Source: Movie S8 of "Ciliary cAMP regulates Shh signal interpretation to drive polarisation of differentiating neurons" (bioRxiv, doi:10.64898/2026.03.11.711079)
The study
The authors film single labelled cells in cultured slices of chick embryo neural tube, and test how Shh signalling is interpreted as progenitors become neurons. DNA is introduced by in ovo electroporation.

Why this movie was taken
It is a check of a reporter of Gli-driven transcription, in an untreated neural progenitor cell. GBS-NLS-KikGR has eight Gli binding sites driving a nuclear protein that is made green and can be converted to red by light. After the existing pool is converted, new green signal reports new Gli-driven expression. mKate2-GPI (magenta) marks cell membranes. Left panel: merge; right panel: green channel alone. The opening frame carries a reporter label and arrows at the green signal. How converted KikGR is coloured in the merge is not stated. Slices were generally imaged as stacks of 40-50 sections 1.5 µm apart, every 10 min for this kind of label. The clock, apparently h:min, reads 11:50 in the last frame. No scale bar is visible in the frames supplied.

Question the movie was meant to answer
How does the green nuclear reporter signal behave over time after photoconversion in a neural progenitor and any progeny?

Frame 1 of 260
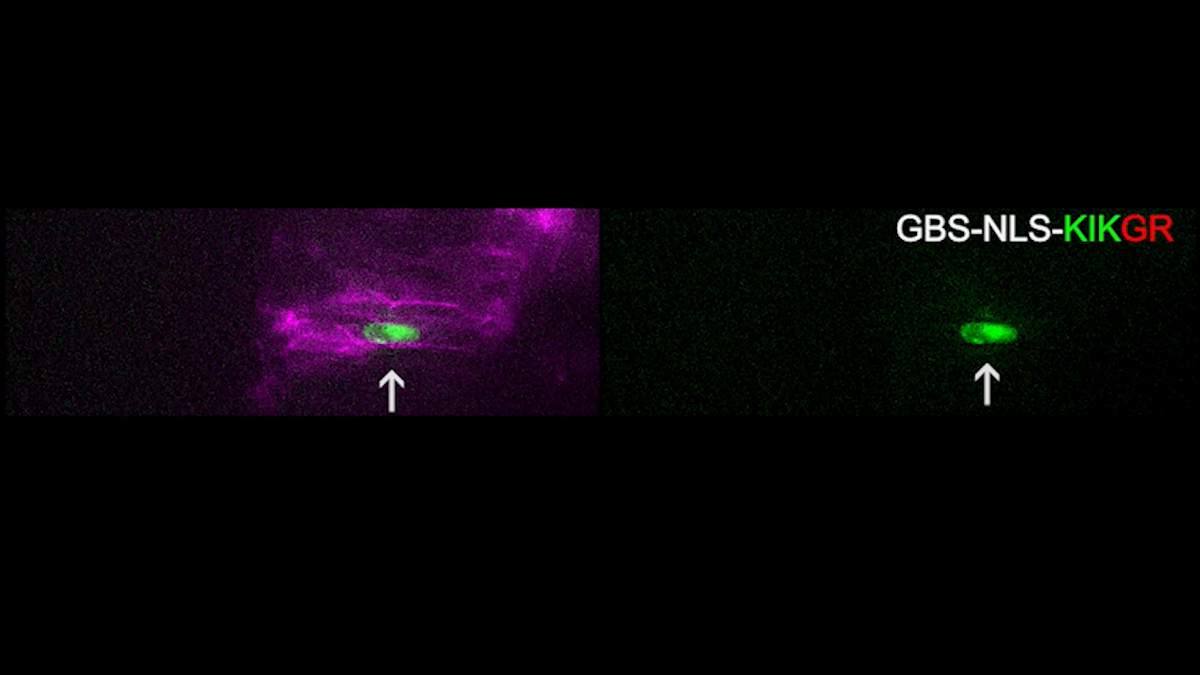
The neural tube wall is a pseudostratified epithelium whose progenitors stretch from the apical (ventricular) surface to the basal surface, their nuclei travelling between the two with the cell cycle. Each carries an apical primary cilium, where Shh signalling is normally transduced: Shh relieves Patched's inhibition of Smoothened, shifting Gli proteins from repressors towards activators. Here, Gli binding to GBS-NLS-KikGR drives a nuclear reporter. Because fluorescent protein can outlast the transcription that made it, a glowing nucleus alone cannot distinguish current from past signalling. Photoconversion resets the readout: unconverted KikGR appearing afterwards must be newly made, although its appearance lags transcription by the time needed for translation and maturation.

This cell has already accumulated unconverted reporter, so it has had Gli-driven transcription. The signal is concentrated in one nucleus, elongated along the mKate2-GPI-labelled processes, as expected for a progenitor nucleus squeezed between neighbours. KikGR is uneven within it, perhaps because of nucleolar exclusion or the optical projection. Bright membranes at both ends of the labelled processes may be endfeet, but this frame does not show which end is apical. The strong unconverted signal suggests that the pool has not yet been converted; the next frames should test this.

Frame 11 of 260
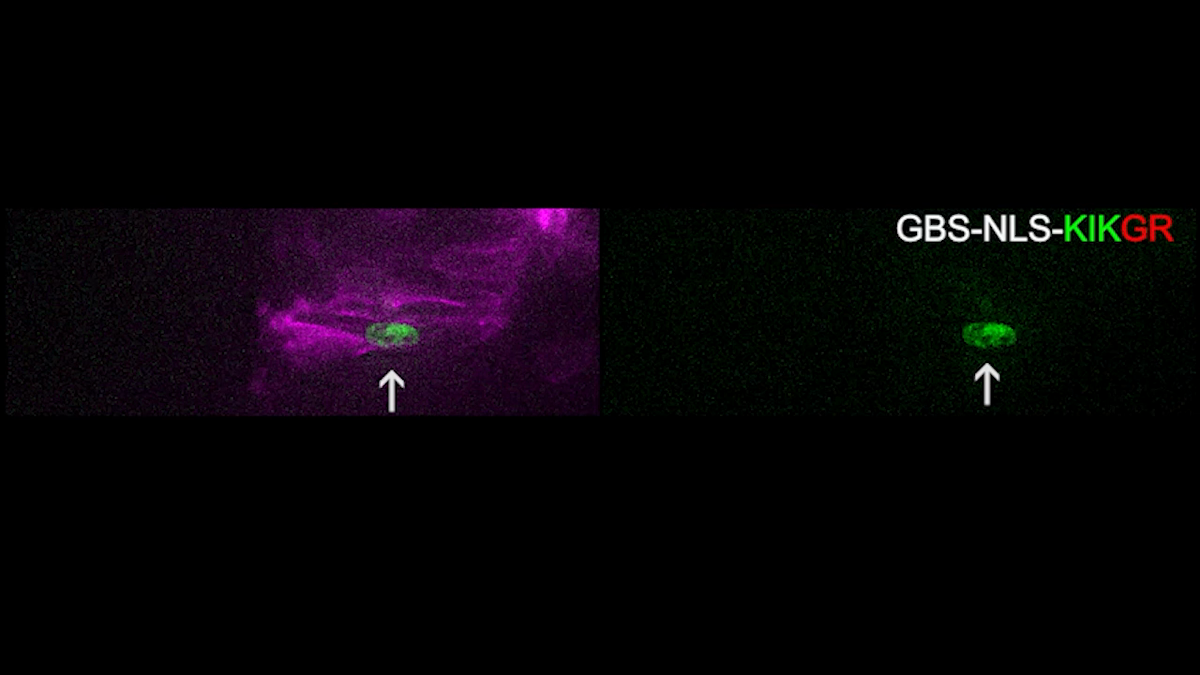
The progenitor still carries its unconverted KikGR pool, so this second still picture most likely also precedes photoconversion. The nuclear signal is only about a fifth lower than before, and mKate2-GPI on the surrounding membranes falls by a similar fraction. Conversion should do the opposite to the two channels: unconverted signal should fall while converted reporter fills the nucleus in the merge, and no such gain appears. A slightly different depth or acquisition, or a little bleaching, explains a parallel loss better than a change in the reporter itself. Turnover is less likely, because it would not dim the membrane marker as well.

The remaining signal is strong and confined to the nucleus, with darker areas that may be nucleoli, now easier to see. The nucleus is slightly shorter while staying in place, and nearby membranes look rearranged, which fits a different moment or optical section of living tissue. The Gli reporter therefore still reports past and present transcription together, and the baseline has not been reset.

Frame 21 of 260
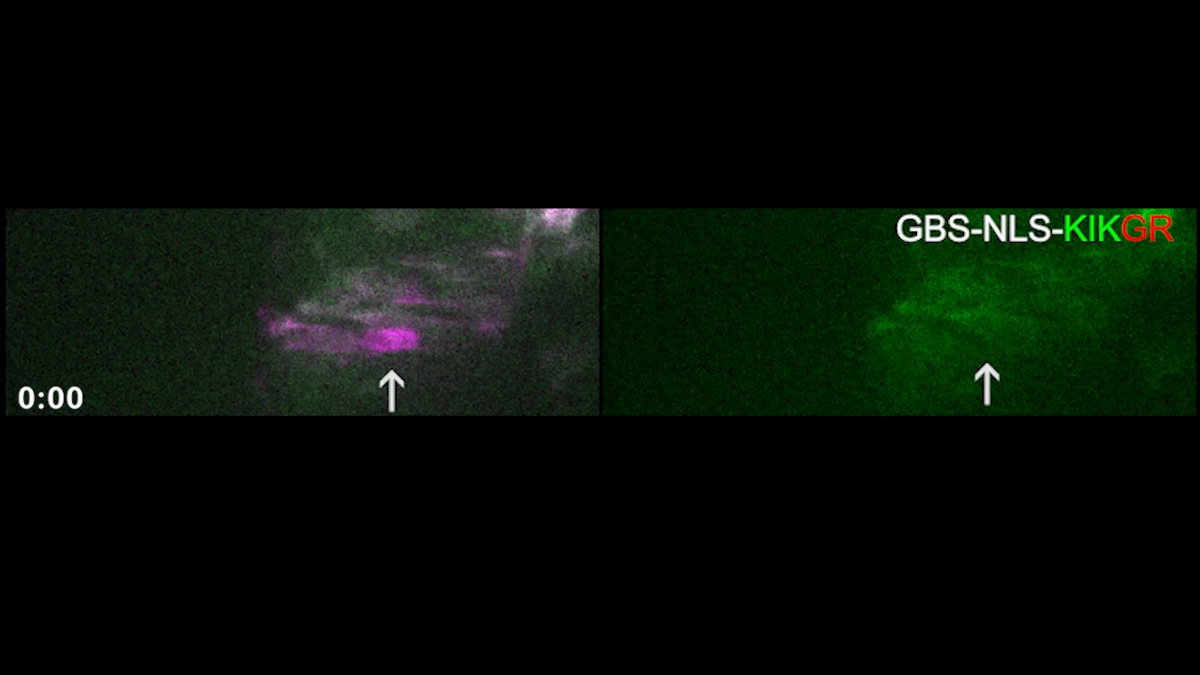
The nucleus has now switched its KikGR pool from the unconverted to the converted form, so the reporter starts the clock (0:00) close to zero. The arrowed nucleus no longer stands out from surrounding tissue in the unconverted channel. In the merge, the same spot now glows with the membrane marker, more than twice as strongly as before, while the surrounding membranes change little. Because mKate2-GPI sits at membranes, a filled nucleus there is best explained by converted KikGR. This also shows that the protein is still present and nuclear, which argues against degradation, bleaching or focus loss.

The haze across the tissue is probably autofluorescence or bleed-through made visible by a stronger display, since it follows the tissue rather than nuclei. It sets the floor that newly made reporter must exceed, and it means later brightness cannot be compared directly with the signal before conversion. Gli activity after conversion is not yet visible.

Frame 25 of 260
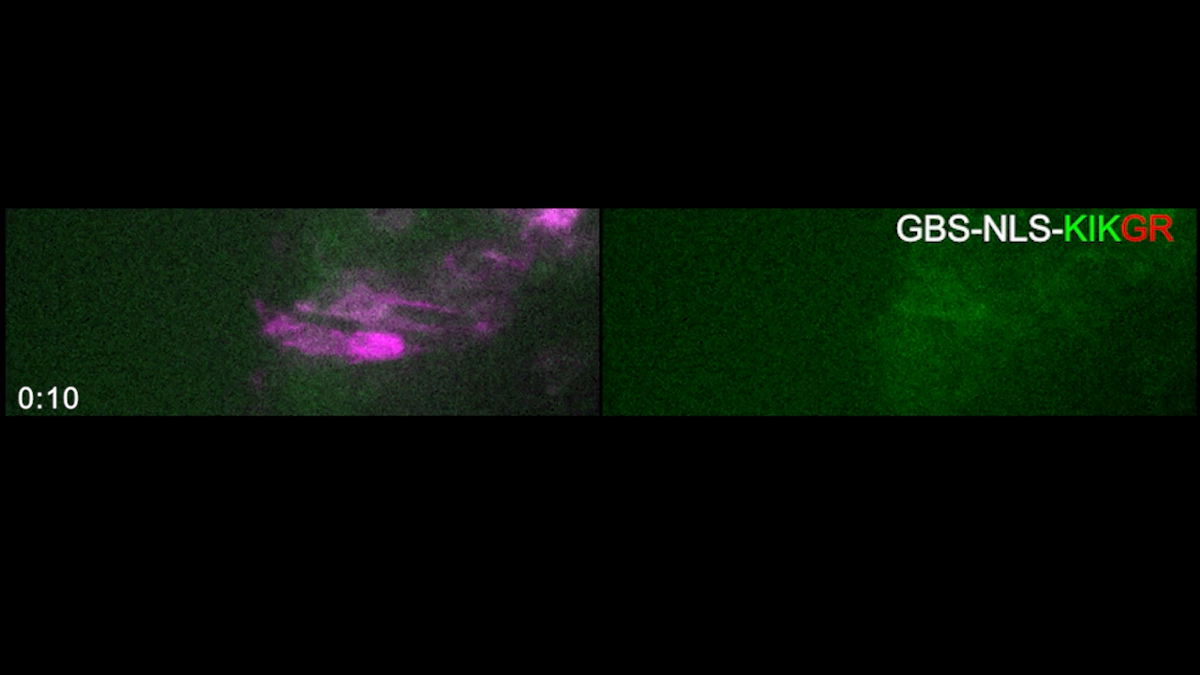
The nucleus holds its converted KikGR but shows no detectable new reporter ten minutes after the reset. This does not mean that Gli is inactive: transcripts already present or made now must still be translated, and the new protein must fold and mature its chromophore before it fluoresces, so silence is expected this early.

The converted nuclear signal looks brighter, but mKate2-GPI along neighbouring processes brightens too, so a change in focus or acquisition is likelier than more reporter. The unconverted channel loses contrast along the processes and in the bright cell cluster at the far tissue edge, where the merge shifts towards the membrane marker. Some of the earlier haze was therefore probably residual signal or bleed-through in labelled cells, rather than tissue autofluorescence alone.

The nucleus has shifted by roughly a quarter of its length towards the nearer tip of the labelled processes, while that tip stays nearly fixed. This could be interkinetic nuclear migration, but one small step cannot exclude slice drift.

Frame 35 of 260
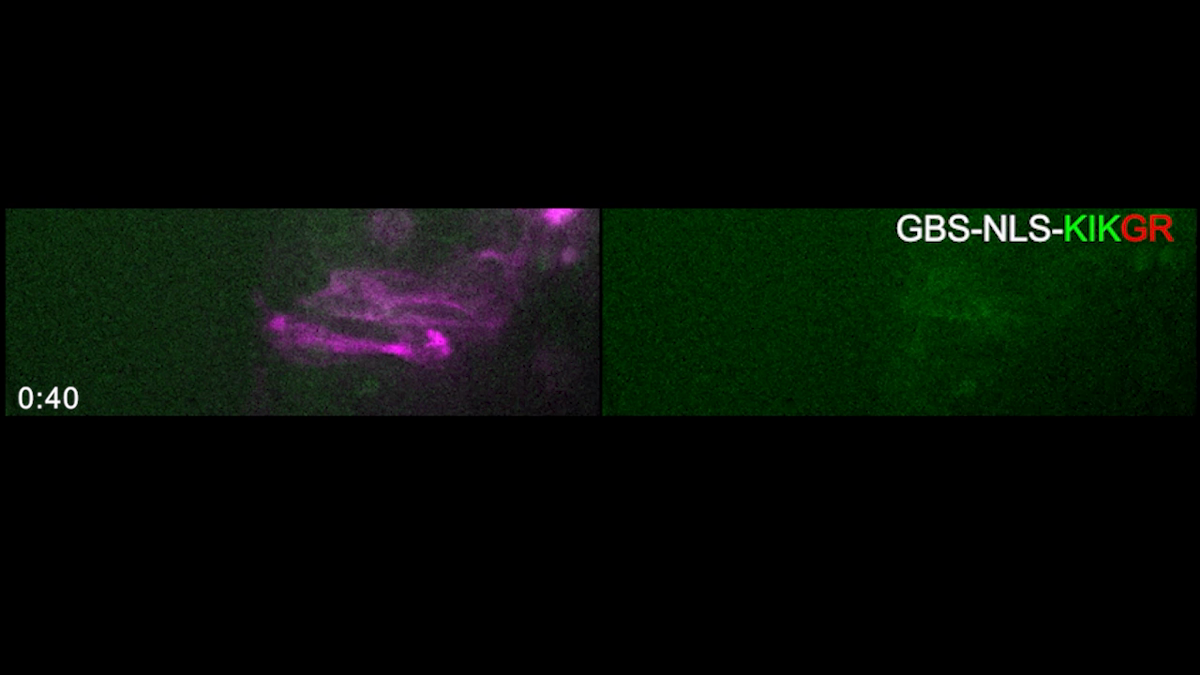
The labelled cell's nucleus reverses, moving away from the process tip at the tissue edge, then its compact converted signal breaks up by 0:40. Between 0:10 and 0:30 the nucleus makes up the step it lost and passes its 0:00 position, advancing about a fifth to a quarter of its length per ten-minute step while its leading end tapers. Neighbouring processes and the tip barely move meanwhile, so active nuclear migration is much likelier than drift.

At 0:40 the filled oval is replaced by two bright patches along the cell axis with a dimmer region between them, and much of the bright signal is lost. Entry into mitosis could do this: nuclear envelope breakdown would release NLS-KikGR into the cytoplasm, diluting it and leaving mKate2-GPI membranes more prominent. The patches could also be separating daughters, a nucleus leaving the imaged depth, or early fragmentation, and one time point cannot decide. Apicobasal polarity is also still unresolved.

No unconverted KikGR rises above the haze in this cell, so new Gli-driven expression is still undetectable forty minutes after the reset.

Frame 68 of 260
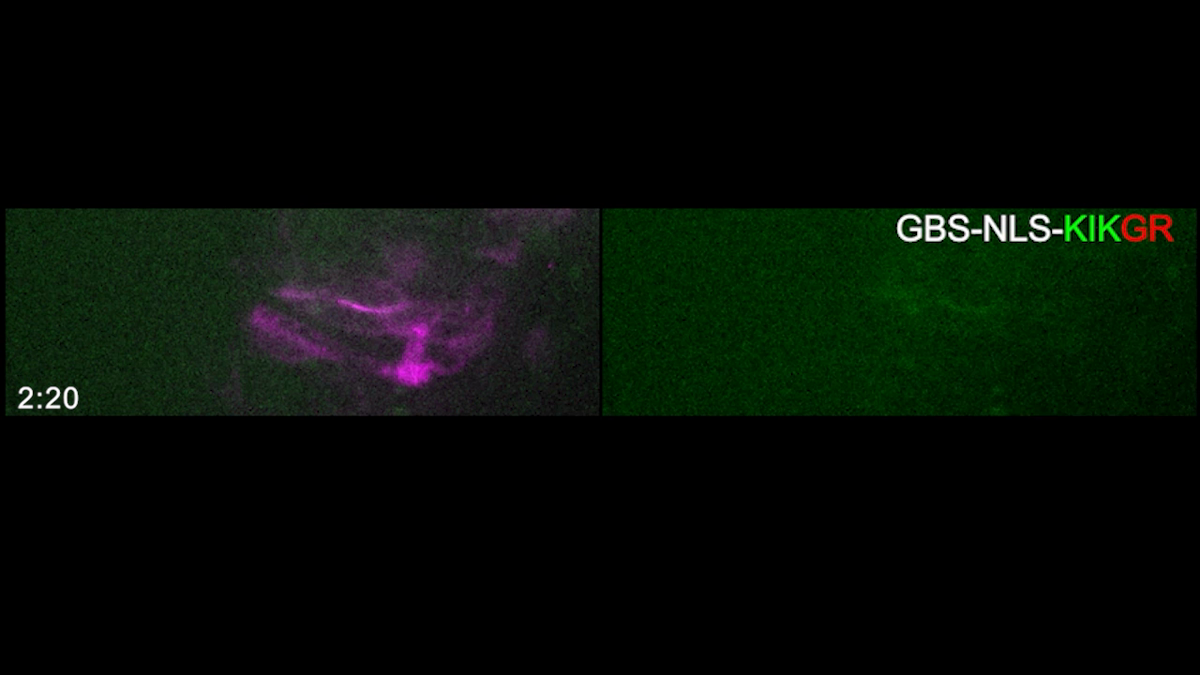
The labelled progenitor most likely enters mitosis, dispersing its converted KikGR and then beginning to gather it in two places, with no clear sign of renewed Gli-driven expression. At 0:50 a single bright bar lies inside a rounded outline near the far end of the processes. By 1:00 to 1:30 the concentrated signal has shrunk to about a quarter of its 0:30 level, leaving a dim, rounded profile, as expected if nuclear envelope breakdown releases an NLS reporter into the cytoplasm. A compact body returns at 1:40, a second is faint beside it at 1:50, and the two lie side by side across the cell axis at 2:00. A bright bridge joins them at 2:10 and 2:20.

This sequence fits division with reporter returning to re-forming nuclei, since progenitors divide at the apical surface after their nuclei migrate there. The bar could be a metaphase plate, but it could equally be folded membrane, because chromosomes are unlabelled and mKate2-GPI shares the merge signal. A nucleus drifting through the imaged depth remains an alternative until two stable nuclei appear.

A faint unconverted spot persists from 1:00 to 2:00 in an adjacent labelled profile, then fades. It is small and does not coincide with the bright bodies, so it is weak evidence of new reporter. The remaining faint line follows a membrane process, probably bleed-through.

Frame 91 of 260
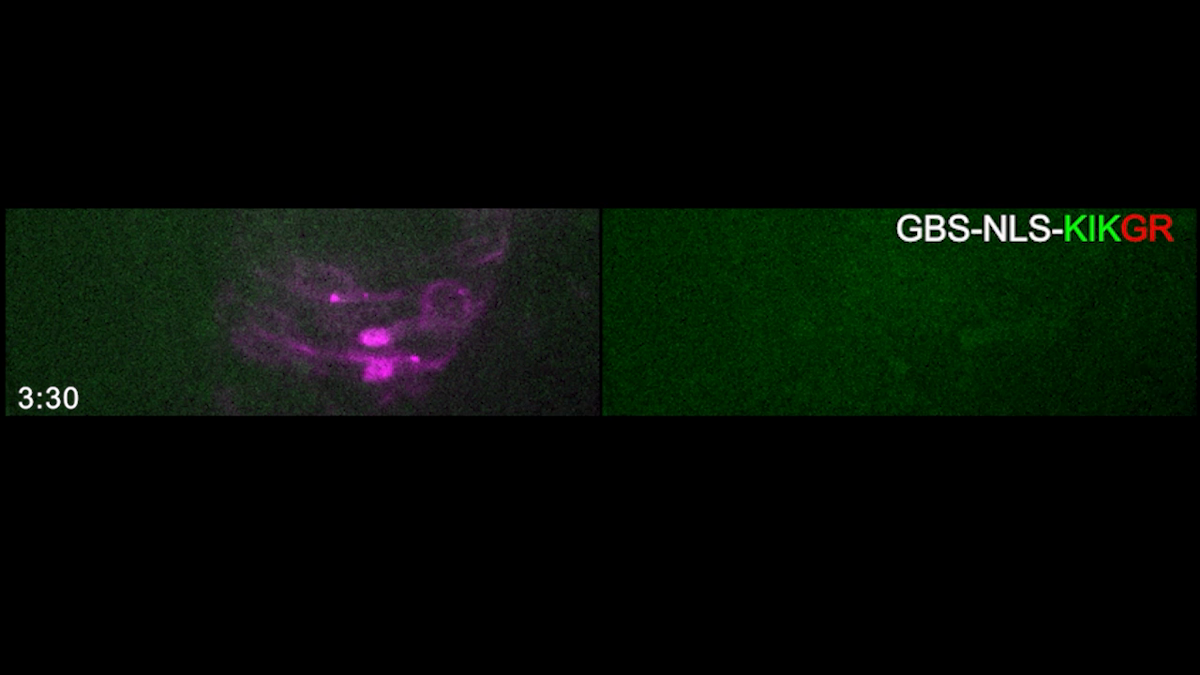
The labelled progenitor has most likely divided, giving two daughter nuclei that share its converted KikGR. The bridge at 2:20 is gone by 2:30, leaving two compact, filled bodies side by side across the cell axis that persist through 3:30. Their combined bright signal recovers to roughly three quarters of the level before dispersal and then holds steady. Each is probably a re-formed nucleus that has re-imported the NLS reporter, so blebbing or membrane folding now looks less likely.

The two bodies part company in their movement. One retreats toward the longer part of the processes from 2:40, by about one nuclear length more than the tissue edge behind it shifts. The other moves about as much as that edge does, so its shift is mostly tissue drift. Rounded mKate2-GPI outlines with dark interiors appear by 3:30 along this edge, near where the division occurred, perhaps other cells rounding for mitosis. That tentatively marks this end as apical, making the first daughter's retreat basal interkinetic migration. The small punctum beside one daughter could be a midbody remnant or a vesicle.

New Gli-driven expression remains unproven: a trace of unconverted signal coincides with one daughter at 3:30, just above the haze.

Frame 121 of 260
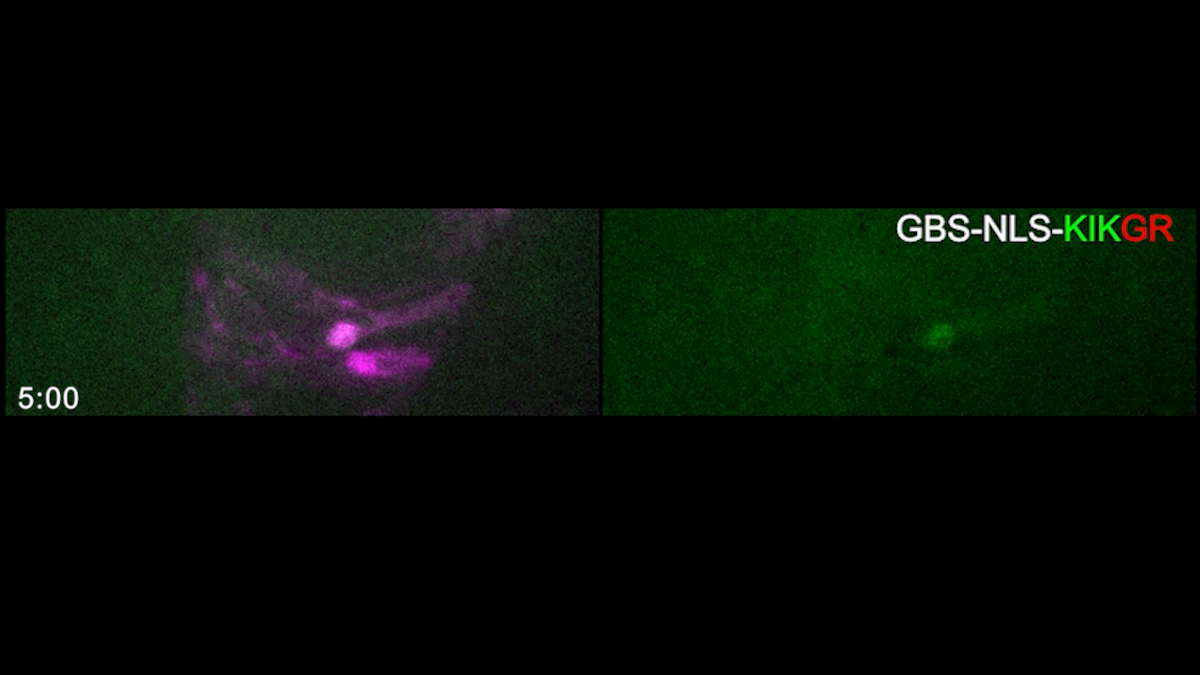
One daughter nucleus now accumulates newly made reporter, the first convincing evidence of Gli-driven transcription since conversion. In the daughter farther from the presumed apical edge, unconverted KikGR stays above the haze after the 3:30 trace, is distinct by 4:00 to 4:10, doubles by 4:30 and rises further by 5:00. That steady climb makes 3:30 its probable beginning. The sister is equally bright in the merge yet stays at background in the unconverted channel, which argues against bleed-through.

Because transcription must precede fluorescence, Gli probably became active in this daughter well before 4:10. The sister may respond later, more weakly or not at all. In mouse neuroepithelium, sister cells usually form cilia and respond to Shh asynchronously (PMC3491994); inheriting the older centriole is a proposed reason, but unequal plasmid inheritance is also possible here.

The presumed apical edge drifts the same way as the nuclei, so the reporting nucleus retreats from it by only about half a nuclear length, with a process reaching toward that edge. Its sister first approaches the edge by nearly one nuclear length, then from 4:10 moves back largely with the tissue. The early divergence cannot be shared drift.

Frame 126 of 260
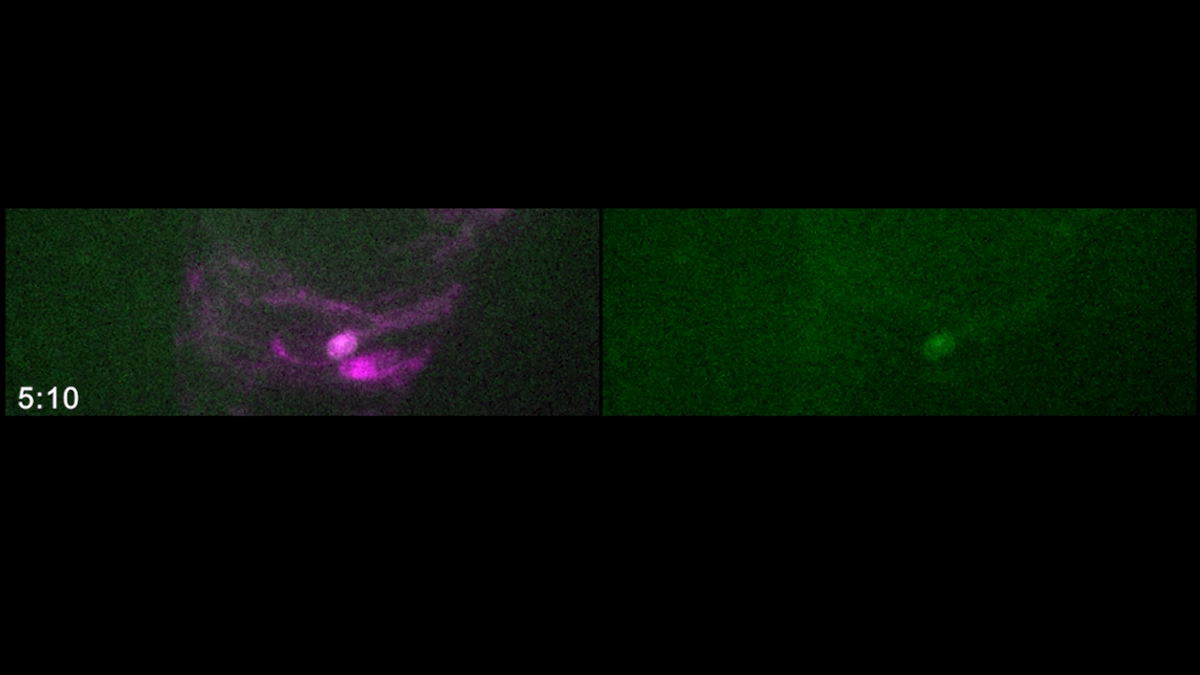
The reporting daughter keeps its newly made KikGR in the nucleus, while its sister remains at background. One ten-minute step brings no clear rise in unconverted signal, as expected if the reporter accumulates over hours. The plateau cannot tell continued Gli activity from persistence of protein already made. The persisting difference between sisters makes momentary noise an unlikely explanation for it.

Both nuclei shift mainly sideways, the reporting one slightly more, so they lie closer together without clear further retreat from the presumed apical edge. mKate2-GPI-labelled processes shift and bend too, so tissue movement or a slight change in imaged depth probably contributes. The process toward that edge now looks continuous with a strand passing beside the reporting nucleus, so my earlier description of it as that daughter's trailing process is uncertain; it may belong to an overlapping cell.

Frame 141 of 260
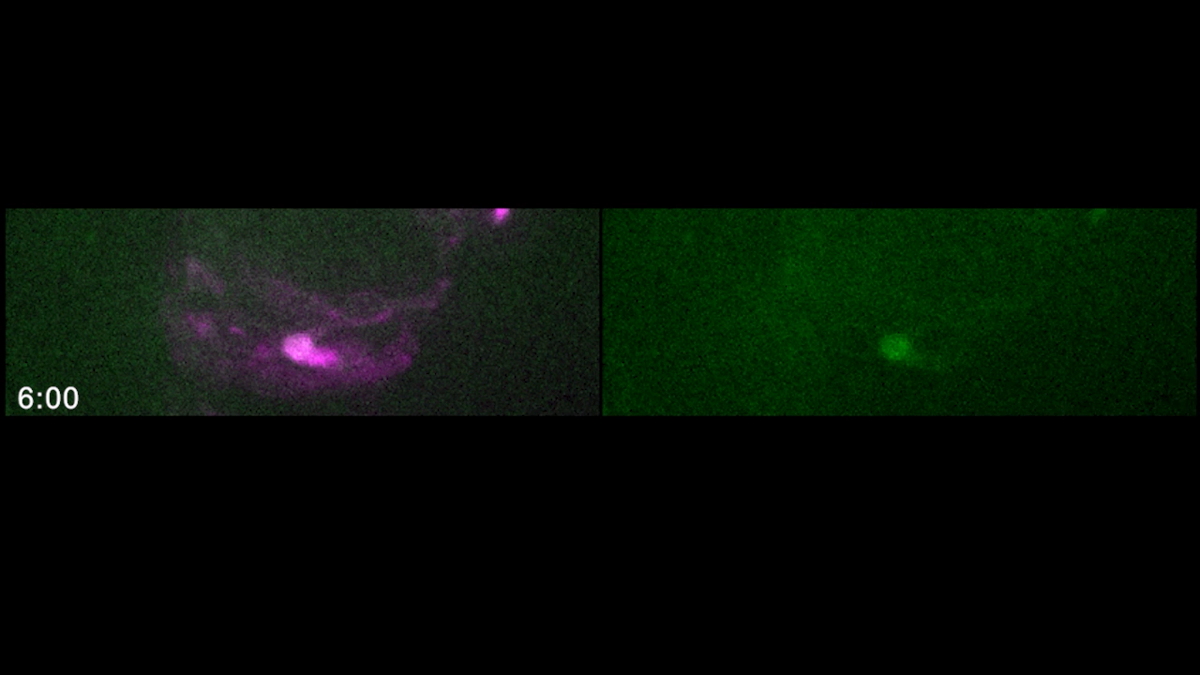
The reporting daughter keeps making or retaining new KikGR while its nucleus resumes its retreat from the presumed apical edge. It rounds up by 5:30 and travels about one and a half nuclear lengths by 6:00. The apical edge itself drifts the same way by more than half a length, so the nucleus's own retreat is nearer three quarters of a length, still consistent with basal interkinetic migration. Its unconverted signal is modestly brighter by 6:00, which favours continued Gli-driven expression, although rounding could also concentrate the signal.

The sister lags until 5:50, then moves more than half a nuclear length within ten minutes, elongating and overlapping the reporting nucleus. Such a late, rapid step suggests active nuclear transport, perhaps with a squeeze between neighbours. At 6:00 faint unconverted signal extends over the sister's position. It could be the sister's own delayed Gli response, but overlap or blur from its brighter neighbour could produce it, so the difference between sisters still stands.

A compact bright body appears farther along the presumed apical edge at 5:50, with a trace of unconverted signal; it is probably another labelled cell entering view.

